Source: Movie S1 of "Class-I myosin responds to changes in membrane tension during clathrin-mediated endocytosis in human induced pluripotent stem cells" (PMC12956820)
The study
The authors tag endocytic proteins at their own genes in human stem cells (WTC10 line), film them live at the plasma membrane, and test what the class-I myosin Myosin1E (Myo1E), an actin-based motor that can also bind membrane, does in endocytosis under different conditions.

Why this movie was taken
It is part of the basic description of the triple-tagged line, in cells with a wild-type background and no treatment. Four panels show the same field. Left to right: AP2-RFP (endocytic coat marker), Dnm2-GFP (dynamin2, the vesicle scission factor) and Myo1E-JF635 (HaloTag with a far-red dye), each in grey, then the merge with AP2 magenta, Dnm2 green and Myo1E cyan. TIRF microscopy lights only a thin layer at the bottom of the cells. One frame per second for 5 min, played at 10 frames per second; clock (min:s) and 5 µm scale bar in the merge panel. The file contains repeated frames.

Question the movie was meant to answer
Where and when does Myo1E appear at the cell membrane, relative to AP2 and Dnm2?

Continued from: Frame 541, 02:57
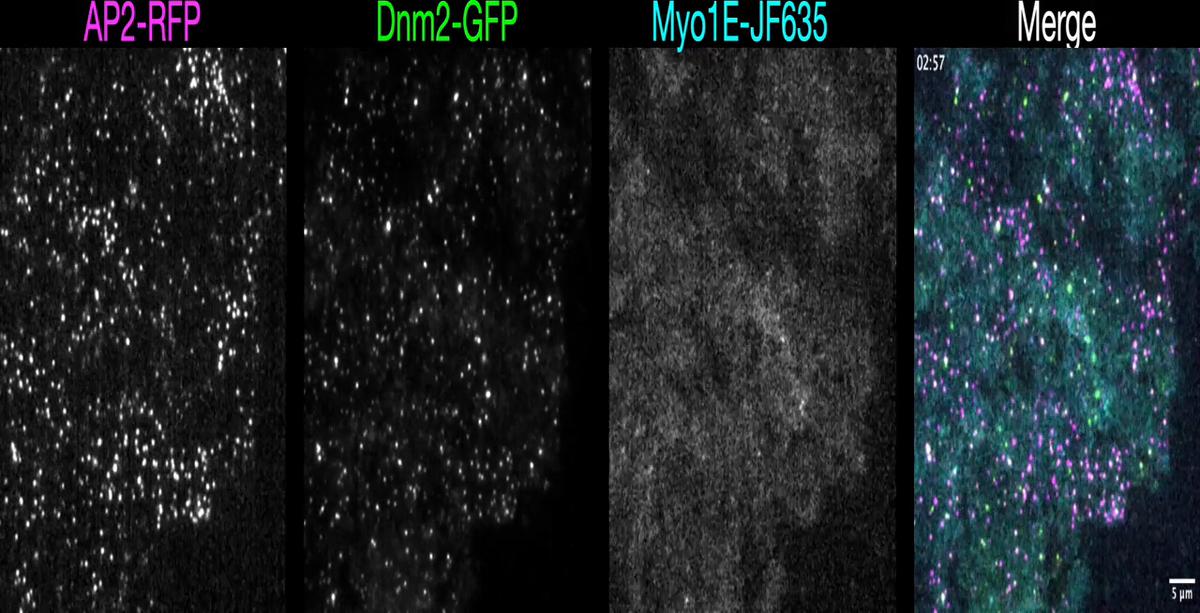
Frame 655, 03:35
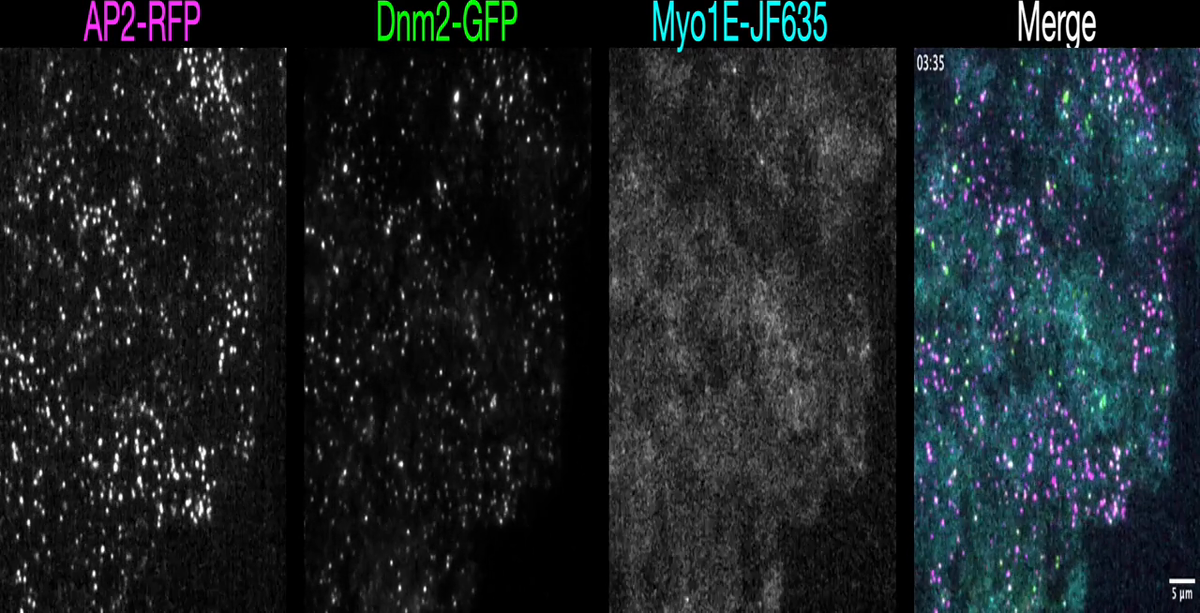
Dynamin2 and Myo1E share one AP2-poor site in sequence and then fade, while a Myo1E patch elsewhere comes first. Midway along the band, the Dnm2 spot that began to brighten earlier peaks around 03:09; Myo1E becomes distinct on it at about 03:03, when Dnm2 is near its plateau, and weakens over the same 20 s or so as Dnm2, which is much reduced by 03:35. Here Myo1E joins after dynamin2 and the two leave together, more like a local actin-linked event than a bare dynamin2 cluster, though AP2 is weak throughout.

At the band's lower end the order is reversed. The bright Myo1E patch has dispersed by 03:01 to 03:04, and a new Dnm2 signal grows at that place from then to about 03:30. Crowding leaves open whether the two belong to one structure.

Above the band, a weak AP2 spot whose dynamin2 is slowly rising shows Myo1E from about 03:10, and the focus without AP2 or Dnm2 persists nearby. Another Myo1E focus accompanies Dnm2 at the cell margin until about 03:37, so local enrichment does not require the band. The band looks more diffuse by 03:35, though its broad shape changes little. AP2 keeps its rows and patches.

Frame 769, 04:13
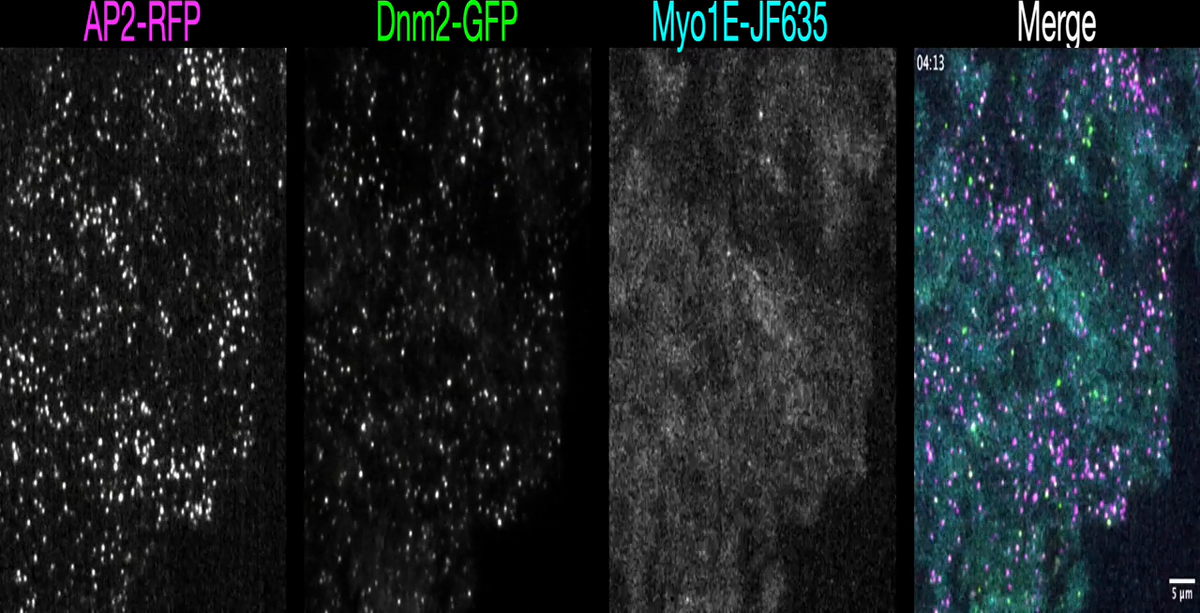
Dynamin2 arrives before Myo1E at an isolated coat, the clearest sequence so far. In the Myo1E-sparse region above the central band, an AP2 spot that has been steady throughout has little Dnm2 at first; Dnm2 climbs steeply from about 03:46 to 03:54, and Myo1E becomes distinct at about 03:58 and is still clear at 04:13. Coat, dynamin2 and Myo1E thus follow one another, with Myo1E about 5 to 10 s behind. A weak Myo1E focus without AP2 or Dnm2 lies about 1 µm away and is fading by 04:13, so it is separate.

Nearby, the brighter Myo1E and Dnm2 pair strengthens together. AP2 is weak there but present, Dnm2 has been rising slowly since the last minute, and Myo1E, faint until about 03:50, builds strongly by 04:05 as Dnm2 reaches its plateau. Sustained actin assembly at a slow site could hold both, and my 5 to 10 s lifetime does not cover either focus.

Other dynamin2 sites show no Myo1E: a long-lived AP2-positive Dnm2 spot higher up dims after about 04:00 while its AP2 remains, so dynamin2 probably disperses there without the coat leaving. Toward the band's lower end, AP2-poor Dnm2 persists as the Myo1E around it weakens. The AP2 rows and patches otherwise hold.

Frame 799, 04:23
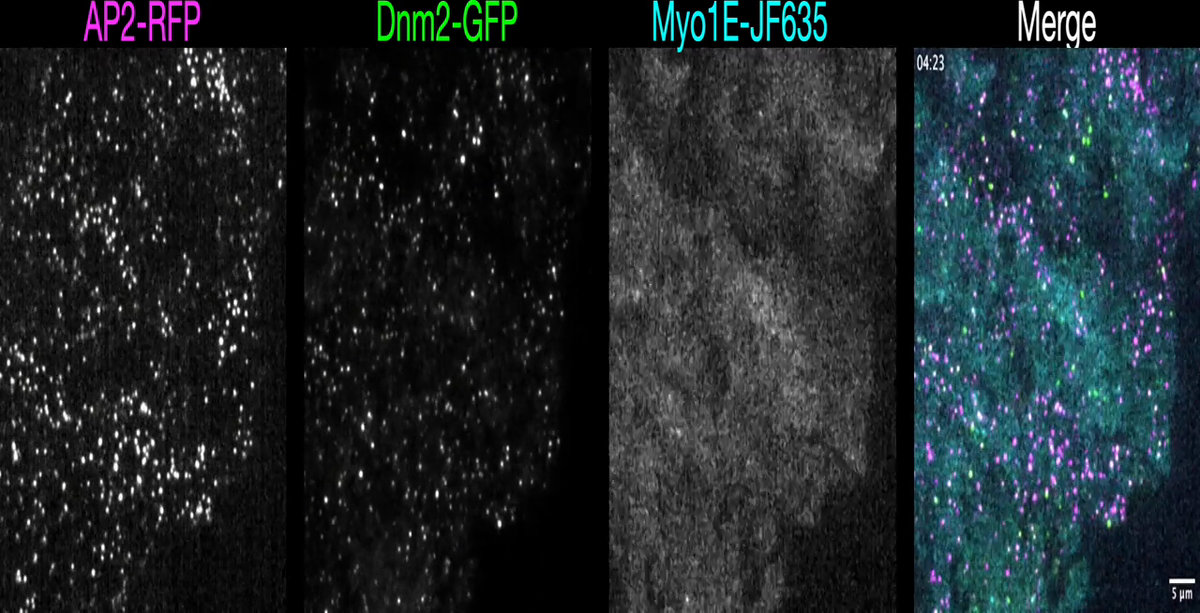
Myo1E thins out at the two dynamin2 sites above the central band but does not leave the brighter one, while dynamin2 and coat hold at both. At the bright pair, Myo1E falls from about 04:15 to roughly half its peak by 04:23 and is still distinct; its Dnm2 stays at full strength and its weak AP2 remains. At the isolated coat where dynamin2 preceded it, Myo1E drops to near background by about 04:23, roughly 25 s after it appeared, with Dnm2 and AP2 unchanged. Neither site has moved inward as a vesicle, which should have dimmed all three proteins. A shrinking local actin patch, or fewer membrane partners, could release part of the Myo1E while dynamin2 persists. Such long-lived dynamin2 still suggests slow sites, so this need not apply to ordinary pits.

The Myo1E focus without AP2 or Dnm2, next to the isolated coat, is lost by about 04:15. A small focus at the upper end of the band also fades, while the band itself persists, consistent with a separate cortical or membrane-associated pool. AP2 clusters barely change.

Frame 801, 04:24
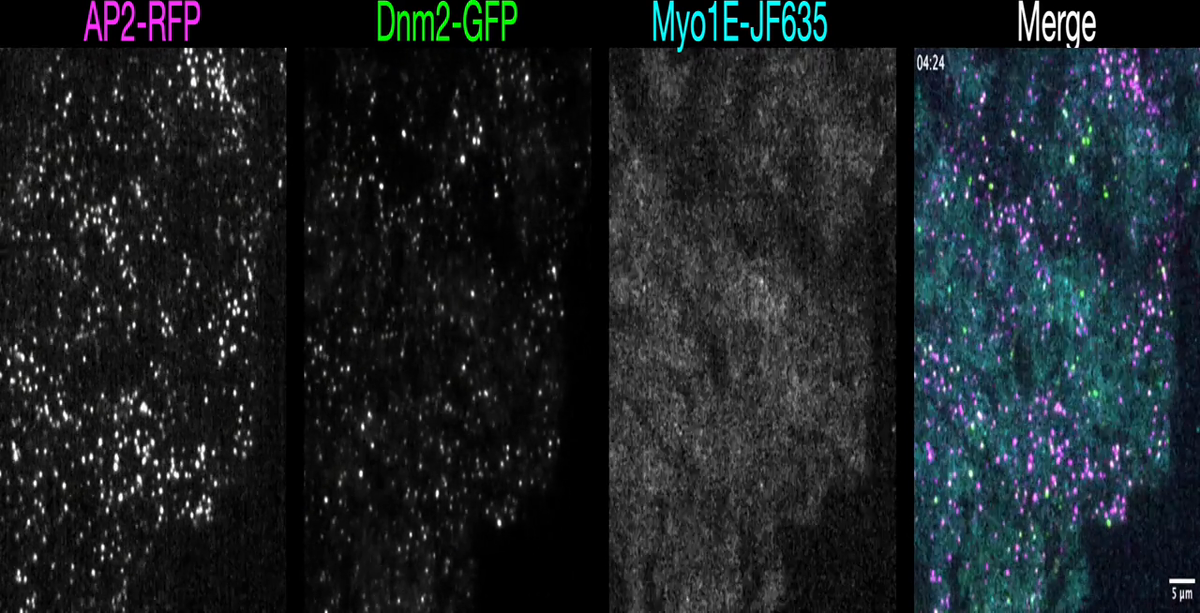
Endocytic coats and necks do not visibly progress in this second. AP2 keeps its rows and patches, and the Dnm2 spots stay in place, including the bright one above the central band. Its Myo1E focus, though about half as strong as at its peak, is still there, so the site has kept part of its Myo1E along with its dynamin2.

Myo1E elsewhere becomes more even: the oblique band loses its sharp outline and keeps only a denser patch in its upper part, and small foci near the cell margin and within the band are no longer distinct. Cortical actin is unlikely to reorganise across the whole cell in one second while every coat holds its position, so this general loss of Myo1E detail is probably noise or image compression, not coordinated release of the motor.

That weakens any reading of the band's small changes of outline as cortical remodelling, since some of them may have the same cause. Averaged over ten seconds, the broad distribution of Myo1E changes only slowly.

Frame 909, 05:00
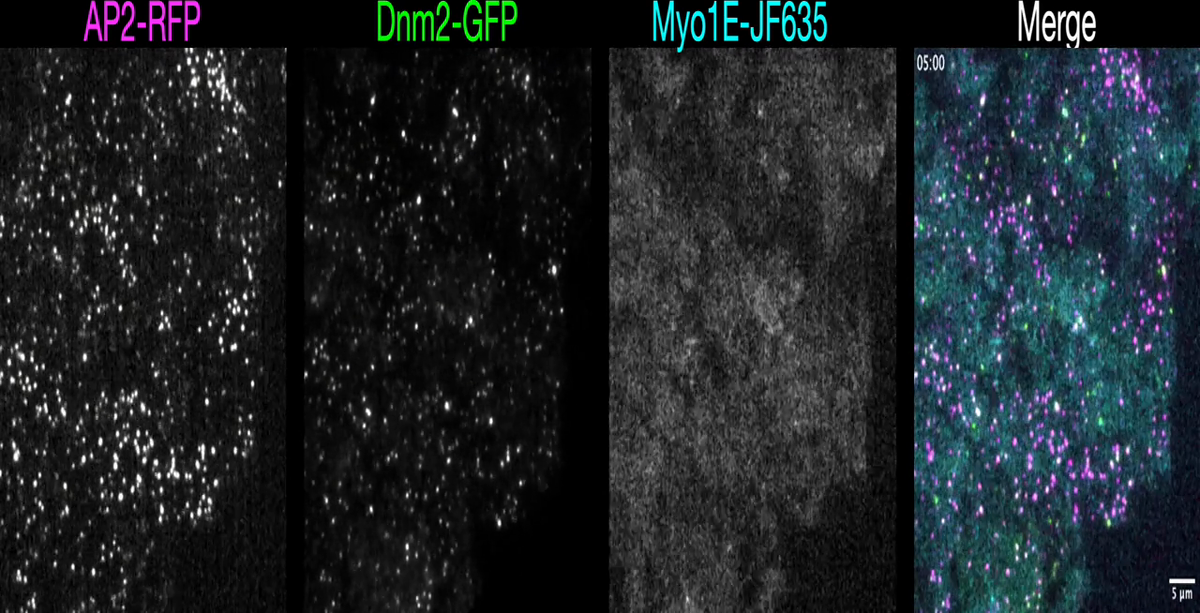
Dynamin2 builds up on an existing coat at the lower edge of the central band, with no clear Myo1E focus until the end at most. AP2 is already there at 04:24, Dnm2 rises from about 04:36 and is strong by 04:48, and Myo1E stays at the level of the band around it, with only a faint focus at 05:00. Here the coat comes first and dynamin2 second; any Myo1E enrichment is later or absent. Farther down, an AP2-poor Dnm2 spot gains a distinct Myo1E focus from about 04:42, after its Dnm2 has begun to rise.

Above the band, the isolated coat keeps its AP2 and Dnm2 until about 04:54. Dnm2 then falls by about half by 05:00 as a Myo1E focus reappears, while AP2 remains, so the coat has not left. The bright pair higher up still holds both Dnm2 and Myo1E, the latter now for well over a minute.

The AP2 rows and patches still hold. Over five minutes, Myo1E is mostly a diffuse pool with sparse foci. About half of those lasting 5 s or more lie on dynamin2 sites, against about one sixth expected by chance, and most of these also carry AP2.

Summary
These stem cells take up cargo through many clathrin-coated pits that mature independently on the ventral membrane. AP2 links cargo and PI(4,5)P2 to clathrin; from other work, dynamin2 then gathers at the neck and cuts it, often helped by branched actin. Throughout the five minutes, AP2 spots turn over within rows and crowded patches that hold their places. Dynamin2 reshuffles faster, although many foci persist for tens of seconds.

Myo1E is mostly a diffuse cytosolic or loosely membrane-bound pool, denser in a central band whose broad shape changes slowly. Sparse foci rise above it, usually for about 5 to 15 s (median 9 s), but about one in ten lasts 25 s or more. The longest sit mainly on slow dynamin2 sites: an elongated structure carrying AP2 holds Myo1E for over two minutes (about 00:06 to 02:40), and a bright pair above the band holds it from about 03:10, with a peak near 04:05, to the end. Probably, Myo1E is retained where actin or membrane partners persist, but actin is not labelled.

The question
For where, Myo1E lies diffusely at the ventral membrane, with foci that favour dynamin2 sites: about half of those lasting at least 5 s, against one sixth expected by chance, and most of these also carry AP2. The rest mark neither AP2 nor dynamin2, or AP2 alone. The reverse link is weak: only about 5% of the dynamin2 events that begin and end in the movie show a distinct Myo1E focus (about 1% at displaced places), so at this signal level most pits show none.

For when, Myo1E is late: the coat comes first, then usually dynamin2, then Myo1E. At an isolated coat, AP2 is steady, dynamin2 climbs at 03:46 to 03:54, and Myo1E appears at about 03:58. The elongated structure (coat and dynamin2 at 00:00, Myo1E from 00:06) and a mid-band site (dynamin2 from 02:40, Myo1E from 03:03) agree on dynamin2 before Myo1E, although AP2 is weak at the second. Averaged over all complete dynamin2 events, Myo1E is weakly raised while dynamin2 is present, mostly after its first quarter, and falls when it goes. The order is not fixed: at an AP2 spot above the band Myo1E gathers at 02:23 and dynamin2 rises further only from 02:40. In fibroblasts, too, Myo1E groups with the dynamin module, which is recruited in a burst before scission [PMC3062526]. Exact timing at ordinary pits is limited by the dim signal.

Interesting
1. Myo1E can fall while dynamin2 and the coat stay (isolated coat, 04:13 to 04:23; elongated structure, from 02:25, about 20 s before its dynamin2 collapses). Dynamin2 alone may not retain it; a short-lived actin patch or membrane partner could. Moderately sure. Test: add an Arp2/3 or actin marker, inhibit Arp2/3, and compare motor- and tail-domain mutants.

2. The longest Myo1E foci sit on long-lived dynamin2 sites. In stem cells, branched actin appears preferentially at stalled pits [PMC9217951], so Myo1E may mark pits that struggle to finish. Low to moderate confidence, because long-lived sites also give more time to be noticed. Test: compare AP2 lifetimes with and without Myo1E, and raise membrane tension.

3. A Myo1E focus without AP2 or dynamin2 persists above the band from about 01:55 to 04:10, and others are brief (02:01 to 02:09). Myo1E therefore also gathers at structures other than dynamin2-bearing pits, perhaps cortical actin patches or adhesions. Their existence is fairly clear; their identity is not. Test: label actin, adhesions and clathrin together with Myo1E.

